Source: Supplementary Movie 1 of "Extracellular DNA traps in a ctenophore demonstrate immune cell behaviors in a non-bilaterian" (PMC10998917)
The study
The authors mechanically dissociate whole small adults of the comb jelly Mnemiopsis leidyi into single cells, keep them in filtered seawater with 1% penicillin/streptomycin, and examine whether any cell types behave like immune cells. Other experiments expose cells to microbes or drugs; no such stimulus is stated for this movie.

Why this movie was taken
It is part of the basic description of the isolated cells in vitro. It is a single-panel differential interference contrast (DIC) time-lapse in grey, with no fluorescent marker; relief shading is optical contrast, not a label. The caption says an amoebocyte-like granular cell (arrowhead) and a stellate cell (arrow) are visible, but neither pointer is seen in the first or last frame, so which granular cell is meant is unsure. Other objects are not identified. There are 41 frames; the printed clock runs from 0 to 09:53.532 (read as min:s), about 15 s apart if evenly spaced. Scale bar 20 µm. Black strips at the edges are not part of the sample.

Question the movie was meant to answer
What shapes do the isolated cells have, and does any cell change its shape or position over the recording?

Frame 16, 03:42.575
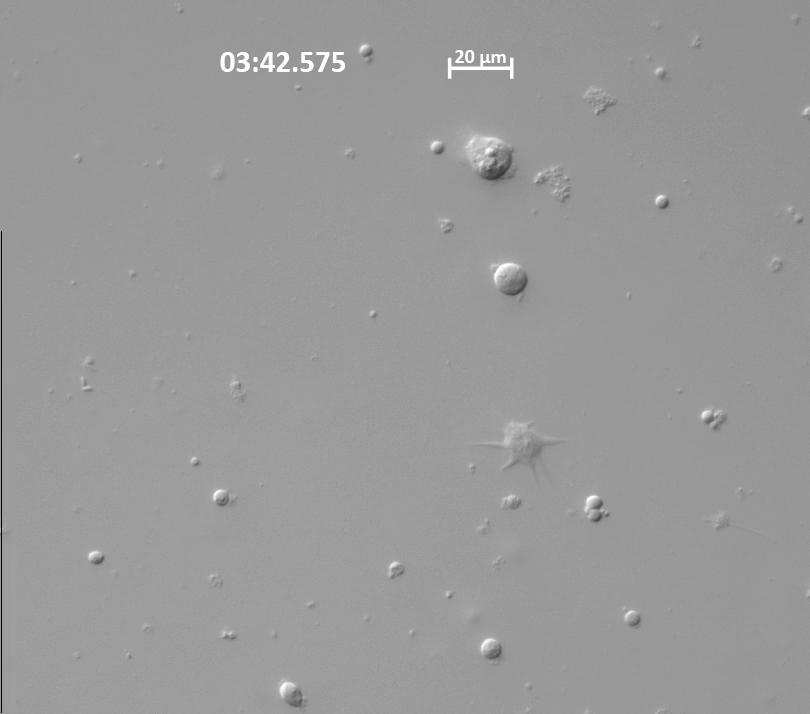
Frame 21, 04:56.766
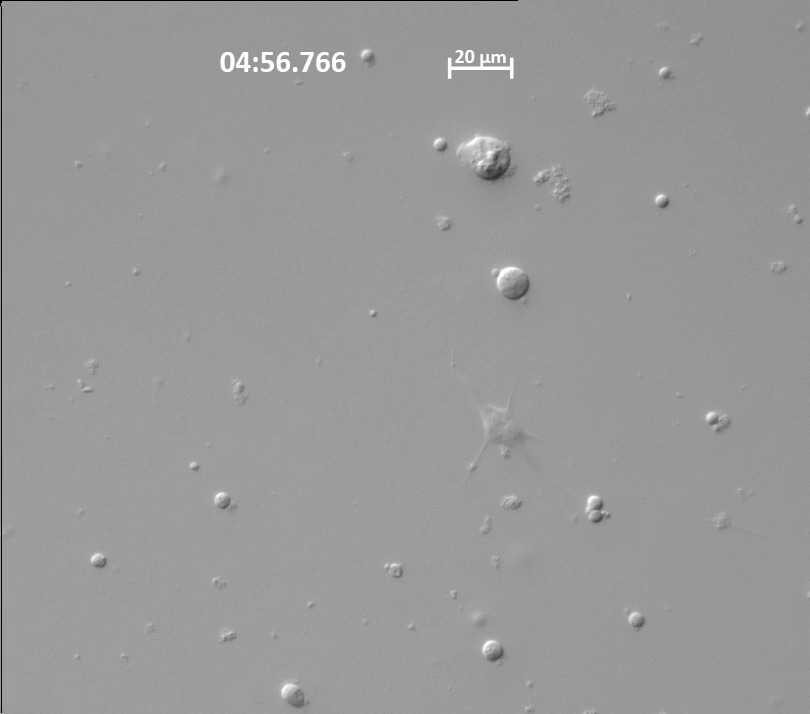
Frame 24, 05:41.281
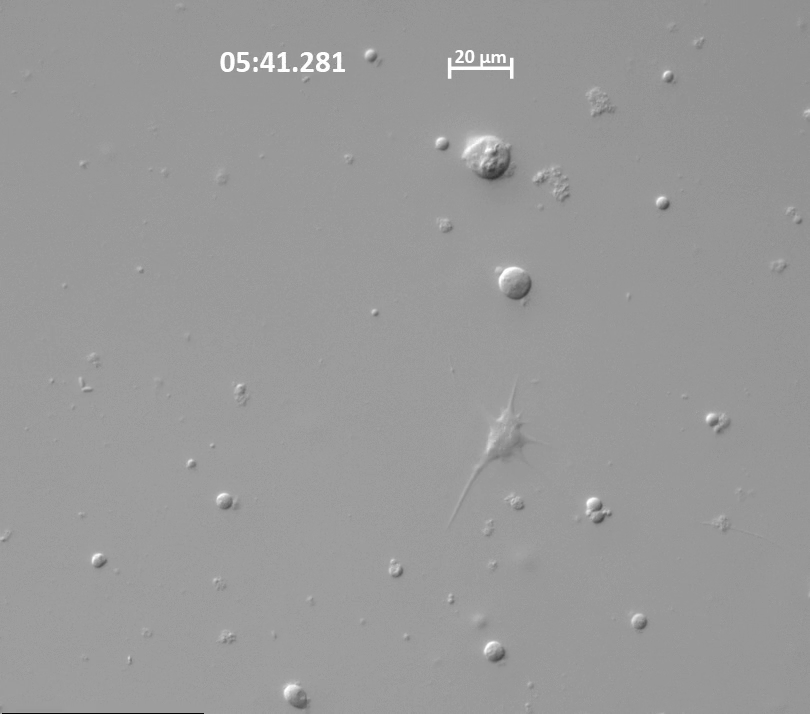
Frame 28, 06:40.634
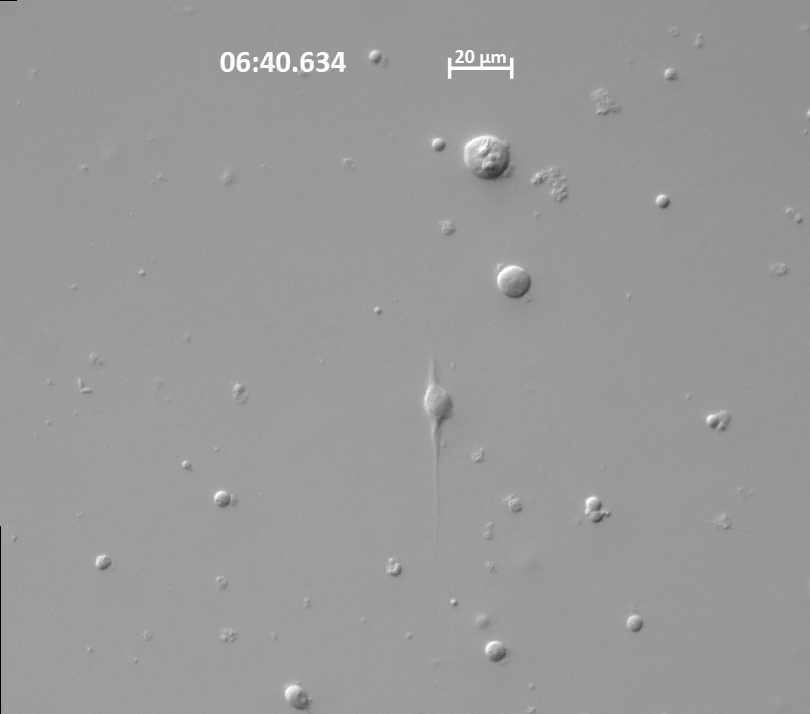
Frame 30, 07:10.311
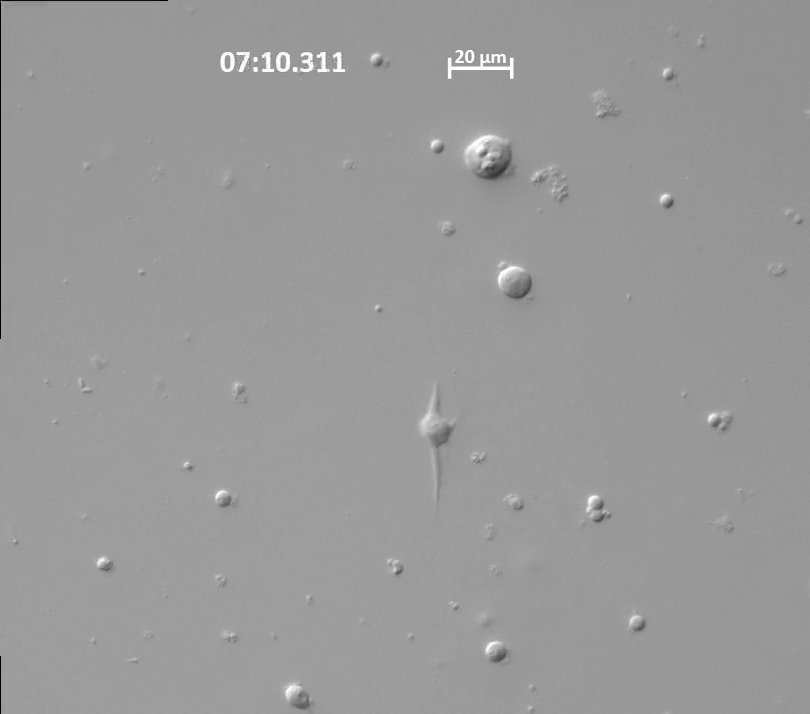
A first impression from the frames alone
The dominant arm becomes the tail: the cell leaves in nearly the opposite direction from its longest arm. Seen: from 04:56 to 05:56 one arm grows steadily while the body hardly moves. The body then migrates sideways and toward the round cell's side, led by a newer process, and the old arm pivots about a nearly fixed tip and stretches to roughly 40 µm. The arm that was longest at 03:12 was also withdrawn without carrying the body. Established: in many crawling cells, the protrusion with the strongest traction becomes the front. Inference: in this cell arms may be exchangeable anchors, with front and rear assigned late by relative grip or contractility, so making an arm and choosing a direction are partly uncoupled.

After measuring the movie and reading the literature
Once, a crawling cell's long arm became tail
One crawling comb-jelly cell grew a long arm whose tip then stayed roughly in place while the body moved off sideways, so the arm ended up trailing; but in two of four moves measured in two cells the body went straight along its longest arm, so arm length did not fix the direction.

The cause of this event is untested: DIC movies give no force or contractility, 15 s sampling cannot order release and motion, and I made no unselected tally of moves. What follows counts four moves picked by eye in two cells.

Between 04:42 and 05:56 the stellate cell in Movie 1 extends one lower-left arm from about 17 to 46 µm while its body moves about 1 µm per frame, then 3.6 µm. In the next 45 s the body moves 24 µm, the tip stays within about 2.6 µm in filtered images, and the arm swings by about 30°. Other debris mostly moves 1 µm or less, so drift is not the cause. The tip probably held: the distal end kinks, and a faint fragment remains where the tip had been, absent before the arm arrived. Against this, the arm end at frame 28 is so faint that the unfiltered sheet puts it about 7 µm shorter, one of four control places also matched moderately, and the match drops at frame 41. Stretch is not established; the arm first shortened.

Two parts of the observation fail. Net motion was 94° from the arm as it lay at the start, not nearly opposite; the first two steps were partly toward it, and only the last was clearly away. The body then fell back, about 8 µm in one frame and more by frame 35, before leaving. And the leading process was not clearly newer: a faint one on that path is visible from 02:58, though unclear at frames 15-16.

The count does not favour either rule. The longest arm led in 2 of 4 moves (Movie 1 frames 2-9, 3° off; Movie 2 second move, 3° off) and ended up trailing in 2 of 4 (this event; Movie 2 first move, with near-equal arms and a retracting tip). A roughly fixed tail tip was seen in 1 of 4. Movies 3-5 cannot test it.

The best reading is a tug-of-war among gripping arms, at about 0.55; direction set by an older process or the particle it reached remains open.

The paper says that stellate cells are motile and quickly vary their processes; the passages, Figs 1 and 3 and supplements I viewed contain no arm analysis. Arm competition is known in macrophages and endothelial cells, late choice between fronts in neutrophil-like cells, and left-behind fibres are well known. What is new is only the case: two ctenophore cells.

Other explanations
1. Direction set by an older upper-left process or the particle it reaches. For: the process is visible before the dominant arm and motion is 25° from that line; the early arm also ended at debris. Against: the process is unclear at frames 15-16; one cell; overlaps with the tug-of-war. About 0.2.
2. Length rule, longest arm becomes the front. For: 2 of 4 moves. Against: 2 of 4 moves. About 0.07.
3. Longest arm becomes the tail as a rule. For: 2 of 4 moves, one by pivoting and one with near-equal arms. Against: 2 of 4. About 0.03.
4. Tip slips rather than holds. For: faint end at frame 28 reads about 7 µm shorter in the unfiltered sheet. Against: filtered tip spread 2.6 µm, kink, fragment. About 0.1.
5. Passive flow or stage drift. For: two debris pieces under the cell moved with it. Against: other debris mostly 1 µm or less while the body moved 24 µm. About 0.02.
Remainder: undecided.

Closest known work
Nearest opened: PMC12757058, macrophages and endothelial cells with many arms choose direction by competition between arms. Same: several competing arms, winners and losers. Different: adhesive hexagonal network, vertebrate cells, model and actin readout. What is left as new: only that similar behaviour is seen in two ctenophore cells on an unpatterned surface.
PMC10150694 (opened): neutrophil-like cells with two fronts commit late, without amplifying early asymmetry; bifurcating channels, no anchored tail.
PMC11062138 (opened): review of 1D migration, protrusions at both ends, stick-slip adhesion, reversals; confined lanes.
PMC7265309 (opened): dendritic cells retract 'loser' protrusions; mechanism is microtubules/Lfc.
PMC9786993 (not opened, abstract): retraction fibres left behind migrating cells.
PMC6941913 (stick-slip; could not be opened).
No ctenophore study of arm competition was found in three searches of titles and abstracts.

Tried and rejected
Unseeded body tracking, locked onto debris, replaced by seeded tracking. Drift and repeated frames as explanations. Length as a rule in either direction, 2 of 4 each way. Stretching of the arm past 50 µm, claimed in my first version, withdrawn: the frame-28 end is too faint. The leading process being newer. Movies 3-5 as tests.

